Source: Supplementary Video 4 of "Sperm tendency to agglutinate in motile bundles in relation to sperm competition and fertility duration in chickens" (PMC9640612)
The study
The authors compare semen from two Egyptian chicken strains, Sharkasi (naked neck) and Dandarawi (normally feathered). They examine whether and how sperm agglutinate, sperm movement and size, and, in separate insemination tests, sperm competition and the duration of fertility.

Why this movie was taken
It is part of the basic description of live sperm from Dandarawi roosters, for comparison with Sharkasi. Semen was diluted (1:1 in the methods for these recordings) and filmed by phase contrast on an inverted microscope, with no stain or fluorescent marker. Samples were viewed either under a coverslip (static) or in a microfluidic slide with flow driven by hydrostatic pressure (dynamic). The caption gives only the video number; from the file order and the view this is probably the dynamic setting, but that is unsure, so the bright band along the top may be a channel sidewall. Single panel with black bars above and below. No clock or scale bar; magnification, flow direction and real frame interval are not given for this movie.

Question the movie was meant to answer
Do Dandarawi sperm swim singly or associate with one another, and how do they move and lie in their surroundings?

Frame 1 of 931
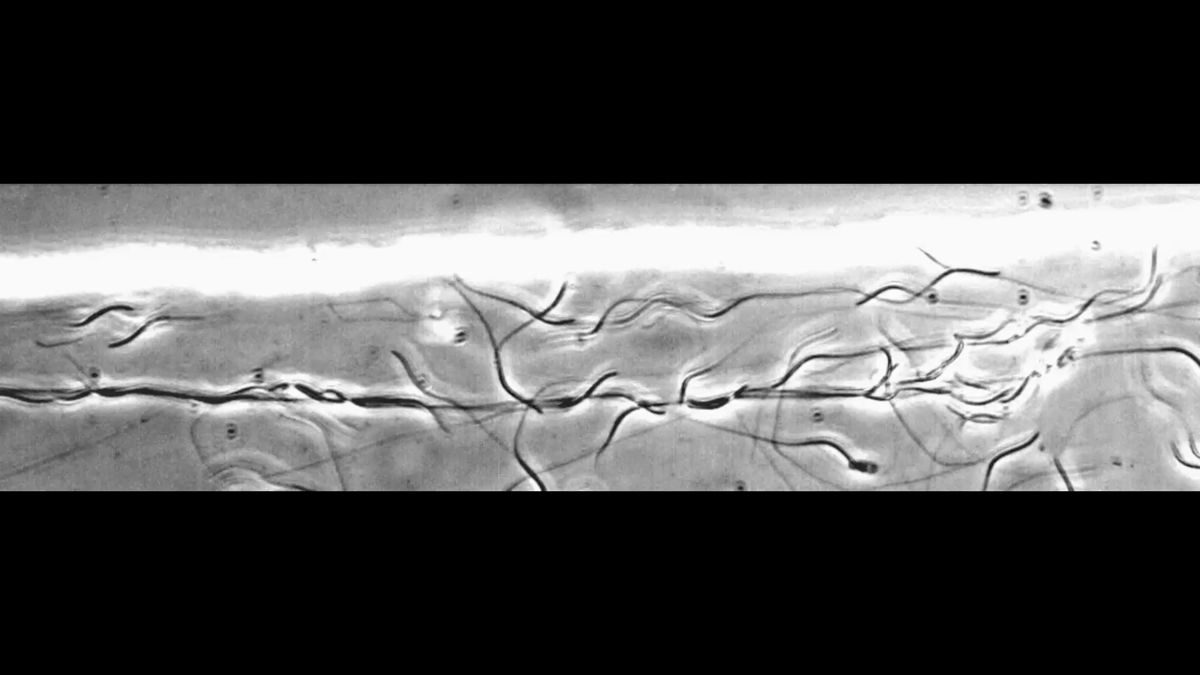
Rooster sperm are long, thread-like cells: a slender, slightly curved head of tightly packed chromatin tipped by a small acrosome, a short mitochondrial midpiece, and a long flagellum whose dynein-driven bending waves push the cell forward. In this unstained semen, the dense heads and nearby thick parts retard light most and look darkest, while the flagella fade into fine threads. The recording asks whether Dandarawi sperm swim singly or associate, and how walls, and perhaps flow, arrange them.

At this moment the population is mixed. Many sperm lie along one narrow line parallel to the presumed sidewall, their dark segments overlapping lengthwise like strands of a rope, and the line frays into a looser tangle at one end. Between this line and the wall, other sperm lie alone or side by side, including two with similar curves and orientation. Several cross the line at steep angles, so alignment is not universal. One cell ends in a rounded dark knob, possibly a bent or swollen head or attached debris.

The line could reflect true sperm-to-sperm adhesion, but cells could also have collected along a surface edge or a strand of material, or been aligned by flow. A single frame cannot separate these, or show which flagella are beating.

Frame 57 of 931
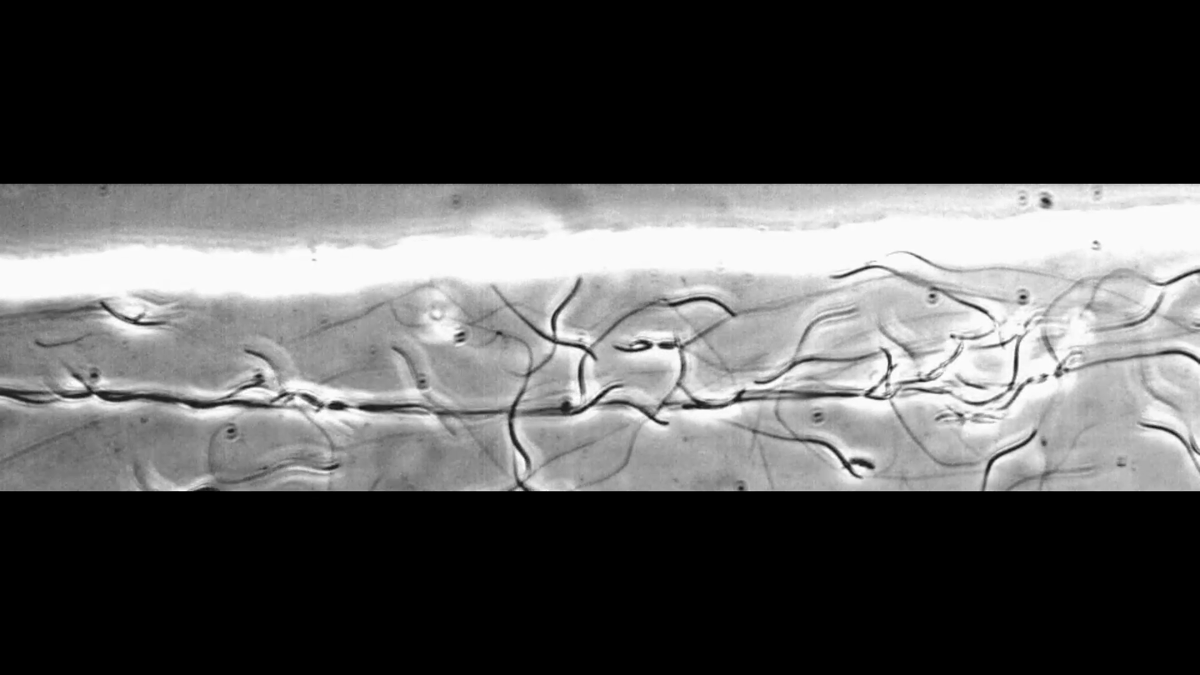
Live sperm are beating around a bundle that barely changes. Along the line, most dark segments keep their places, so these cells are held or have stalled there, whereas its neighbours keep reshaping as dynein-driven bends travel along their flagella. Sperm cross it in both directions. One that started below pushes its dark front part up through the line and beyond, tail following; another, whose tip began at the line, drives its front down and out the far side until its hind part lies across the strands. Contact alone therefore does not capture a cell, though both may have passed at a different depth.

Above the line, several sperm swing their dark front parts through wide angles around nearly fixed crossing points and gain little ground, probably because a segment is tethered to the glass or a neighbour. The pair near the wall also stays together, its curves repeatedly separating and overlapping; that may be adhesion or simply crowding.

The knobbed cell now ends in an open hook, favouring a bent end over debris. No common drift sweeps the cells along, so strong flow is not evident here; the unmoving specks sit in the optics and cannot report it.

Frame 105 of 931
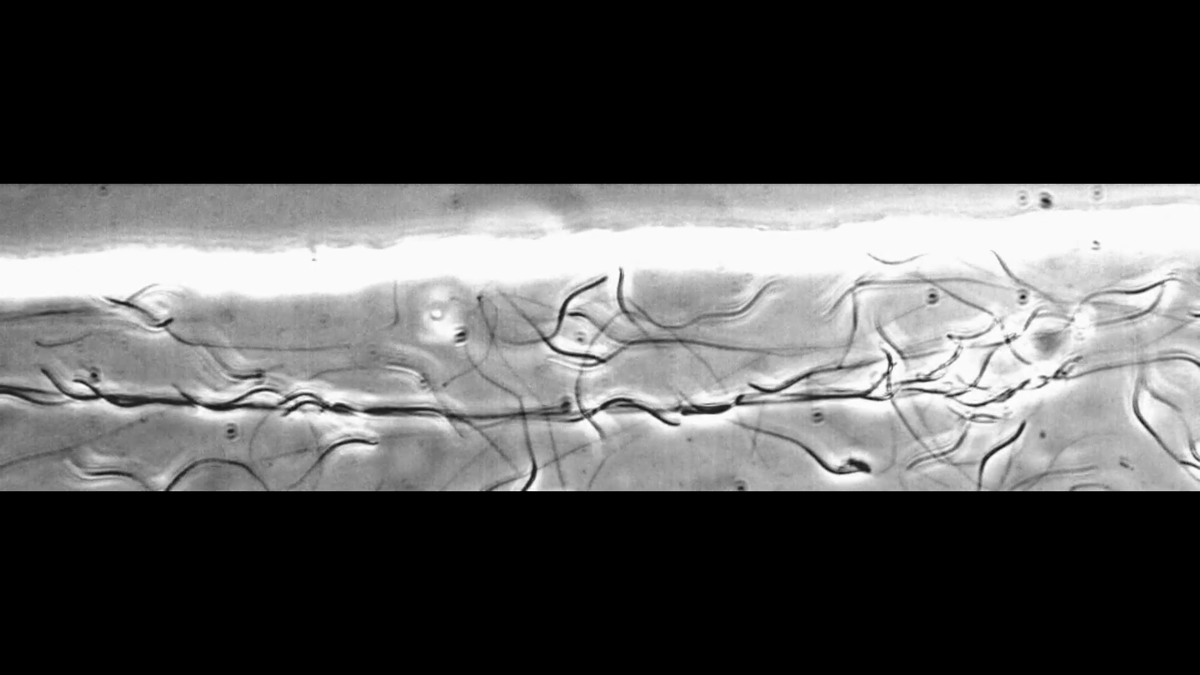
The bundle is alive and slightly mobile, not a pile of dead cells. One member near mid-line keeps its dark front part pressed into the line while its arch flexes, and its tip creeps steadily forward by a small fraction of that part's length. This revises my "held or stalled": at least this cell slides slowly. Its flagellum probably still generates thrust, but contact with neighbours or a surface takes up most of it, so the cell is guided lengthwise.

Above it, the crossed pair shows tethering more clearly: one dark arm barely shifts while the other sweeps about the crossing. A nearby cell advances toward that crossing and now overlaps the swinging arm, but whether it sticks or merely overlaps at another depth is unresolved. The sperm that was crossing downward has gone through, trailing only its thin tail across the line.

Below the line, the knobbed cell stays put, its tip again looking closed, so the hook was probably a change of tilt rather than uncoiling. Neighbours move in different directions, so active beating rather than flow accounts for this motion.

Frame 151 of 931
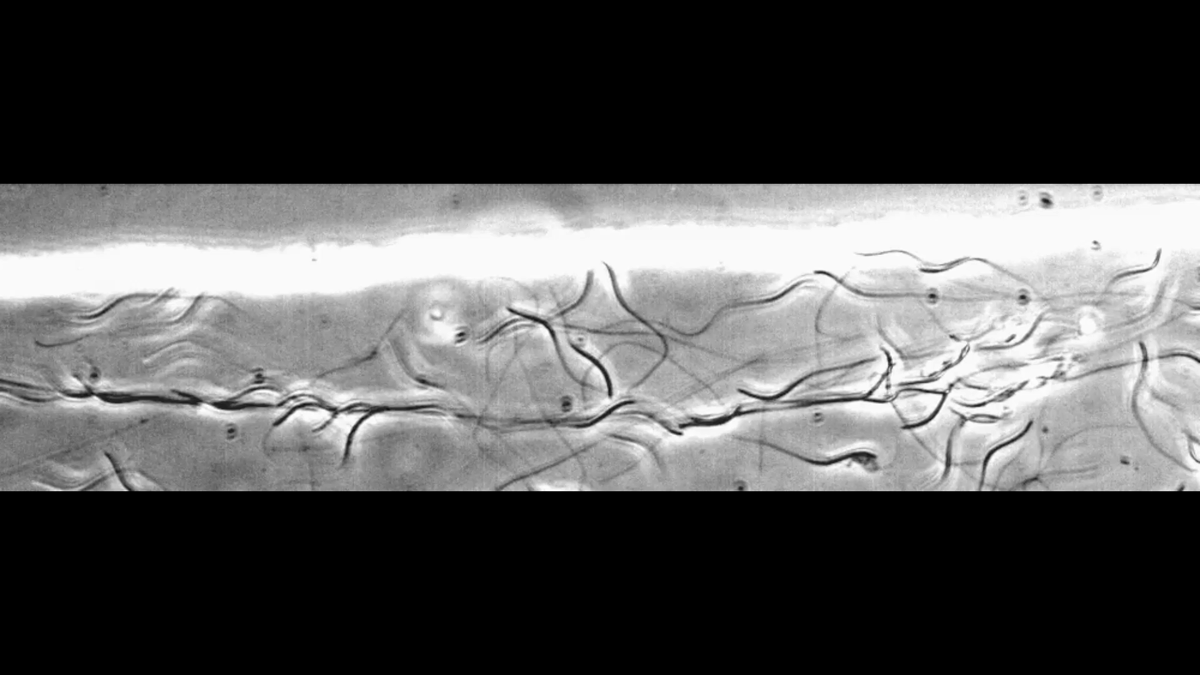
The bundle keeps its core while sperm test its edges. The sliding member I described has stalled: its tip dips and rises as its arch flexes but hardly advances, so its creep was intermittent. Toward the bundle's other end, several dark front parts project below the line. Beneath them, a sperm that was beating freely gains ground until the tip of its dark front touches the line, its tail curling away below. The same bend returns about every dozen frames, so its flagellum beats regularly against the contact. It looks like a visitor pressed to the bundle, perhaps held at the tip, rather than a member swinging out.

The crossed pair also looks less firmly tethered than I suggested. One member swings back and forth but gains ground, and its dark tip now reaches the line's margin; whether it will bind is open. Meanwhile the sperm crossing mid-line sweeps its front beneath it without joining.

Beside the presumed sidewall, two sperm keep their dark ends at its edge as their bodies flex. Bull sperm in microchannels follow walls and corners (PMC4876399); that may apply here, although the bright band could hide their tips.

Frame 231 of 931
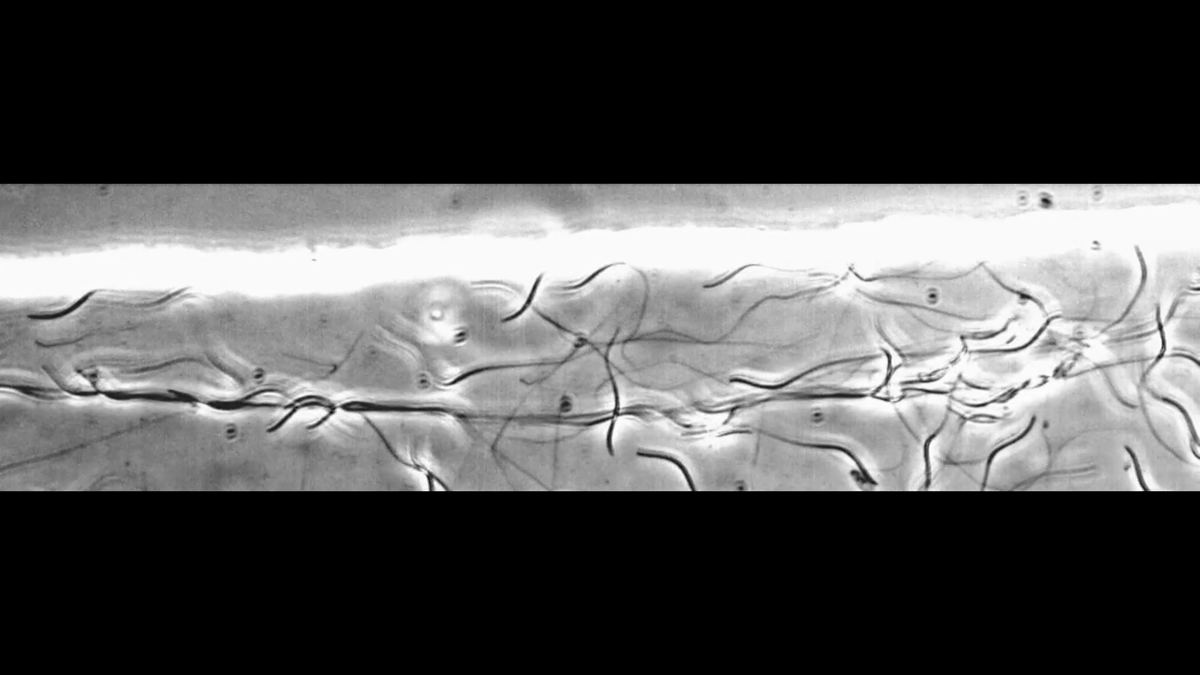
Contact with the bundle is proving brief and reversible, while its core stays put. The visitor from below pokes the tip of its dark front through the line several times, then lies along its underside, slides forward beneath it and swims away, until its thin tail trails back toward the line. This quick exit after many beats at the line suggests weak contact that flagellar thrust can break, although the cell may simply have been passing underneath.

The question I left open about the swinging member of the crossed pair has an answer so far: its dark front has crossed the line and extends beyond, so contact has not drawn it into alignment. Another sperm swings its front from side to side while advancing toward the line, but has not clearly joined.

Near mid-line, beside the sliding member, the dark segments give way to a blurred, bright patch, and a dark front now begins to arch out below it, so a member may be leaving. The two sperm at the sidewall no longer hold their posts, so wall contact also looks temporary.

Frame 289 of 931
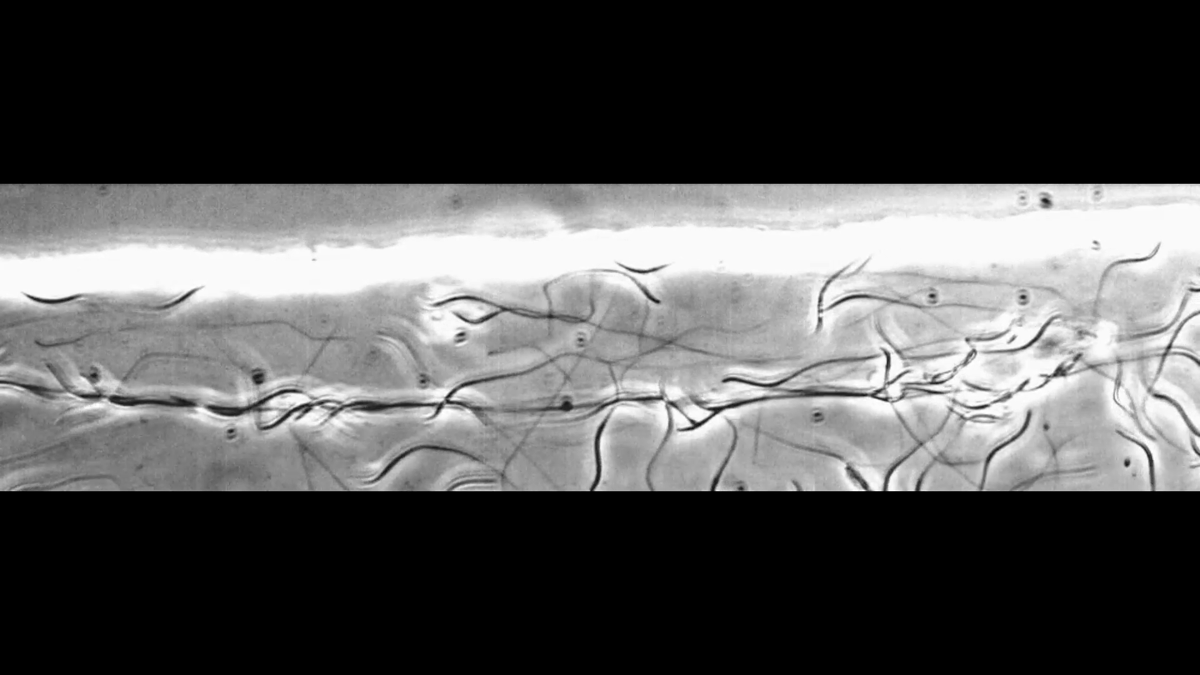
Contact with the bundle seems to steer sperm briefly without committing them to it. The cell I left advancing from above reaches the line, lies along it so closely that its dark front merges with a member's, then turns and pushes its tip out on the far side, its hind part still above. It either adhered weakly, so that flagellar thrust soon broke the contact, or simply overlapped at another depth.

The former crossed-pair cell keeps moving through, and now nearly all its dark front lies beyond the line. Beside it, traffic runs both ways. One sperm swims up from below until its dark tip reaches the line and pokes past it, its hind part trailing below. Close by, a front arches out of the line at the mid-line patch and swims off the other way, leaving a thin tail leading back, so a member has probably left. Dark segments reappear at the patch, so defocus may explain part of the earlier loss.

Nearer the wall, two sperm overlap front parts and advance the same way before their tips fork while their bodies still cross, a brief association at most. Two others flex at the wall's edge throughout, so wall contact can outlast what I implied.

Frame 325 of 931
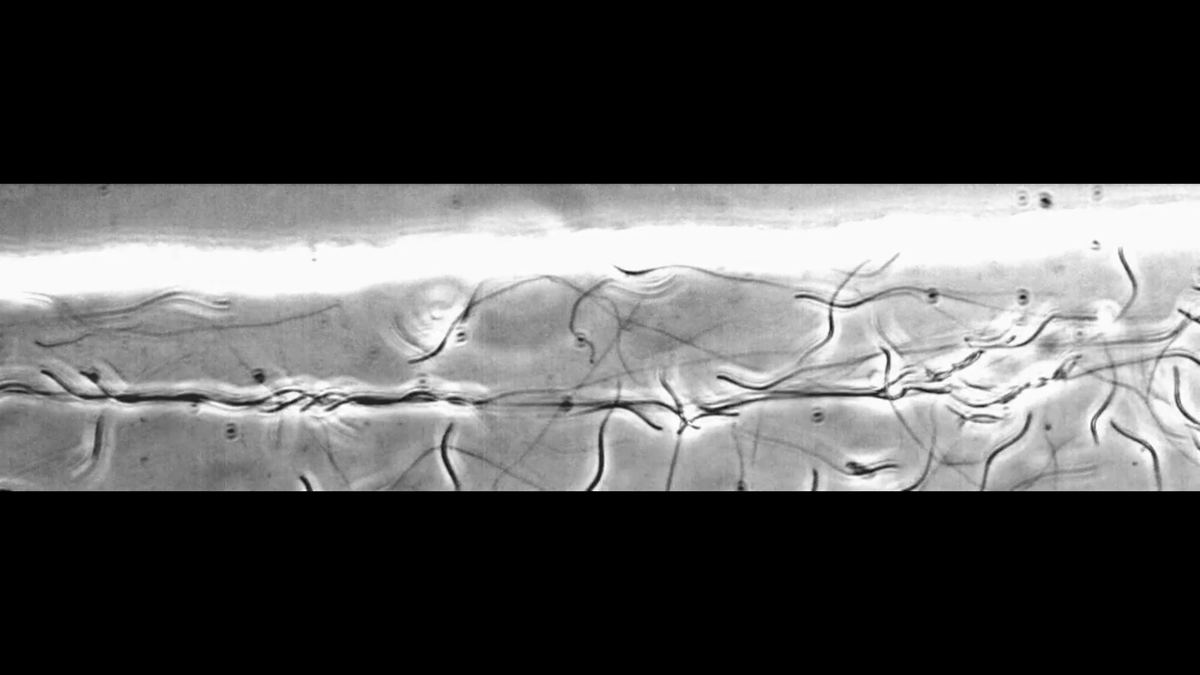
The bundle now takes in a new member, so I need to correct my reading that contact steers sperm "without committing them". The cell that had pushed its tip across the line swings that tip back, and its dark front settles lengthwise against the core while its thinner hind part still slants in from above. It then creeps along the line, its tip lifting out once before it lies back down in a low arch. Its flagellum probably supplies the thrust, with neighbours or an underlying edge turning that push into sliding. Staying in line after lifting off favours some adhesion over chance overlap, but does not prove it.

Nearer the wall, the forked pair also outlasts the "brief association" I allowed. Their fronts close into nearly one strand and extend toward the line, though a gap opens briefly behind. Close contact and matched bending could hold them together; sticky surfaces remain a guess.

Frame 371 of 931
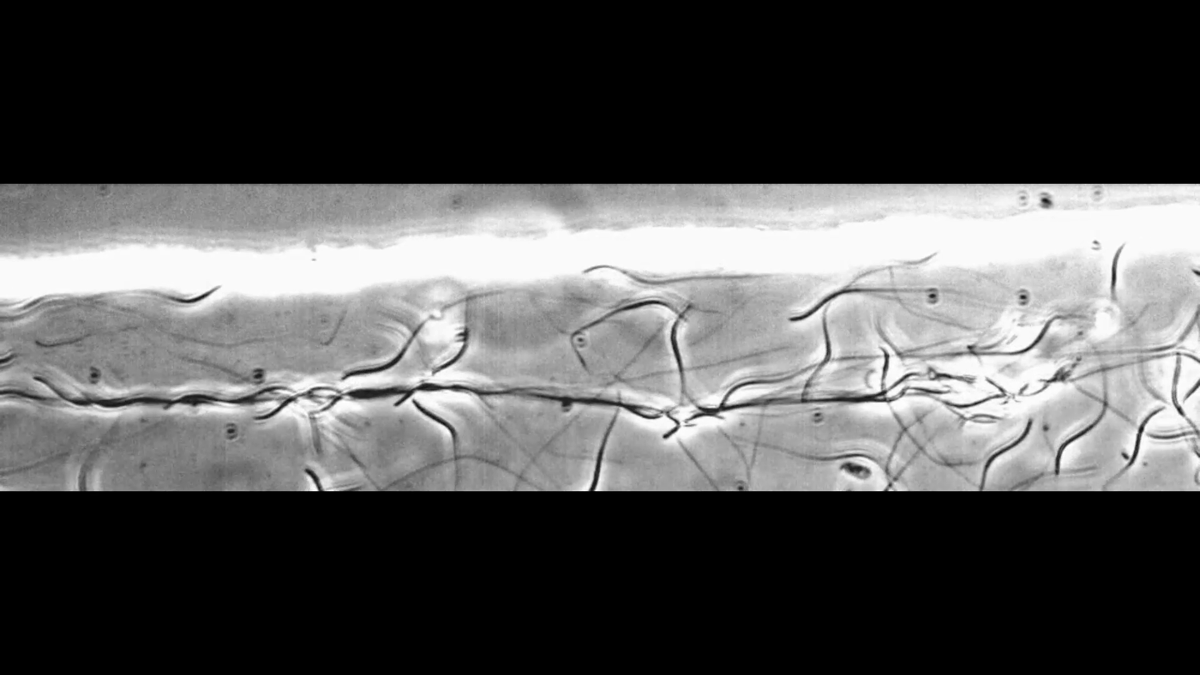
Two sperm that looked like a unit separate and approach the bundle independently, so I was too quick to treat the closing of the forked pair near the wall as a lasting bond. Their joined strand opens between the fronts. The leader then swings its dark front from side to side while gaining ground, touches the line and lifts off again; its partner follows a separate path and stops just short. Probably they shared a course and briefly matched bends, rather than being firmly glued.

The sperm that had swum up to mid-line from below now completes a crossing: its whole dark front stands on the wall side, and only its thin tail still lies across the bundle. Another from below creeps up with alternating sweeps and reaches the edge without lying down along it. Contact seems insufficient; a sperm may also need a shallow angle to align.

In the bundle, probably the recently joined cell flattens its arch and pokes its tip out below while staying in place, so it is held but still flexible. The knobbed cell becomes a compact oval, perhaps by folding or tilting.

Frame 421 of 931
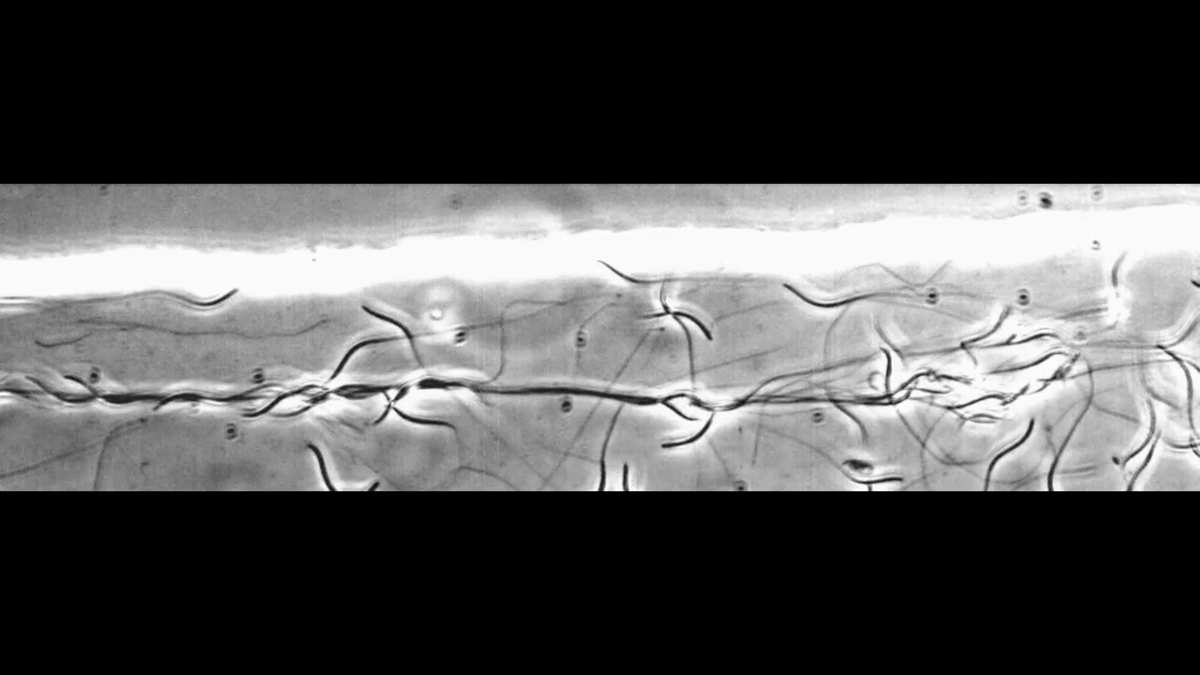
The bundle takes in one of two neighbouring sperm, so entry seems to depend on how each cell meets it, not simply on reaching it. The former follower, which had stopped just short, pushes its dark front into the line and partly across it until mainly its thin tail remains above. Its front may now lie along the core or underneath; overlap hides which. The former leader keeps flexing, touching and lifting its tip with almost no net advance, so something behind its front probably holds it back while dynein still bends it.

My idea that alignment needs a shallow angle now looks weak: the leader lay nearly parallel and did not join, whereas the follower entered obliquely.

Nearer the wall, the sperm that crossed from below meets another's front. The two form an X that flexes about one point while both keep beating; tangling, mild adhesion or overlap at different depths could all produce it. From below, the other sperm now overlaps the line, its tip working slowly along it while its body still slants away. Near the leader, another front comes into focus pointing toward the wall, its hind part leading back to the bundle, so contact need not align the whole cell.

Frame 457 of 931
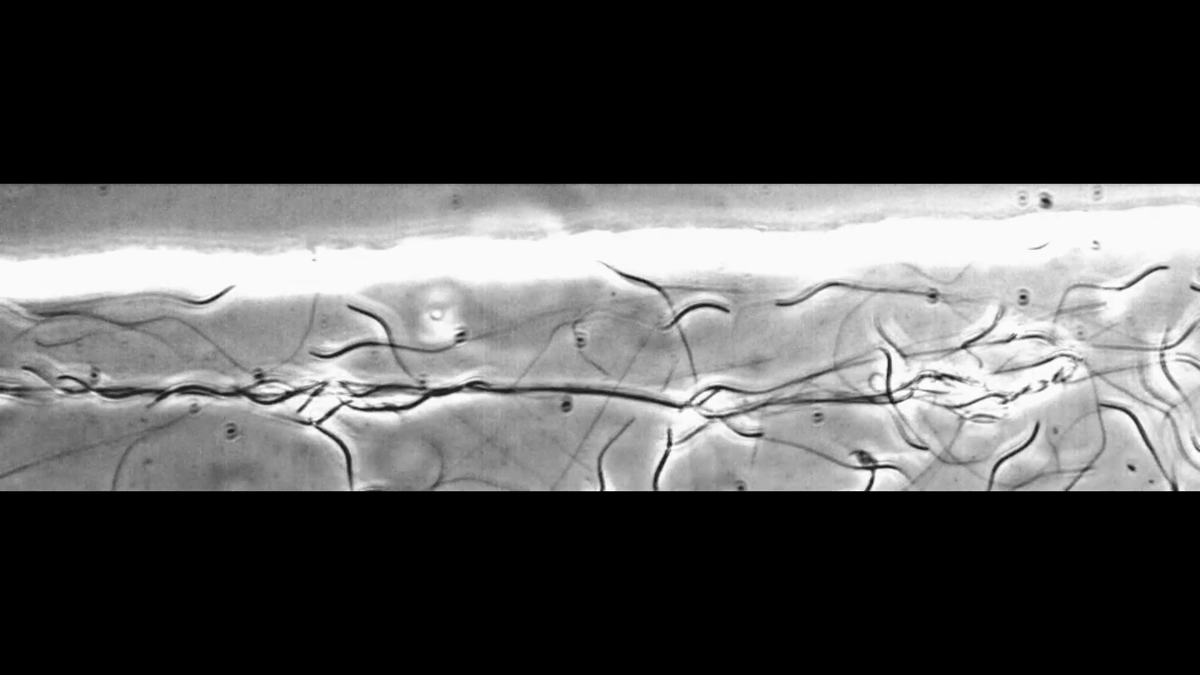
The bundle works like a loose, flexible cable: beating members prise it open without scattering it. Beside the sperm that had overlapped it from below, its strands separate into loops with clear gaps, while the cable stays joined on either side. That sperm swings back to nearly the same curve several times, so its flagellum is beating while its front is held. By the end it is no longer distinct, and a dark strand bows beneath the core. It may have aligned there, or pushed a member outward; overlap prevents a choice. Loosely attached cells whose bends fall out of step would probably open such gaps.

The former leader lifts clear of the line, gains a little ground, then flexes in place. Its crossing with the wall-pointing sperm shifts too, so that contact is not a fixed tether.

From below, another sperm edges upward and its tip meets a splayed strand, but it remains steeply angled. Along the sidewall, a sperm emerges and extends its front, another sign that wall contact is temporary.

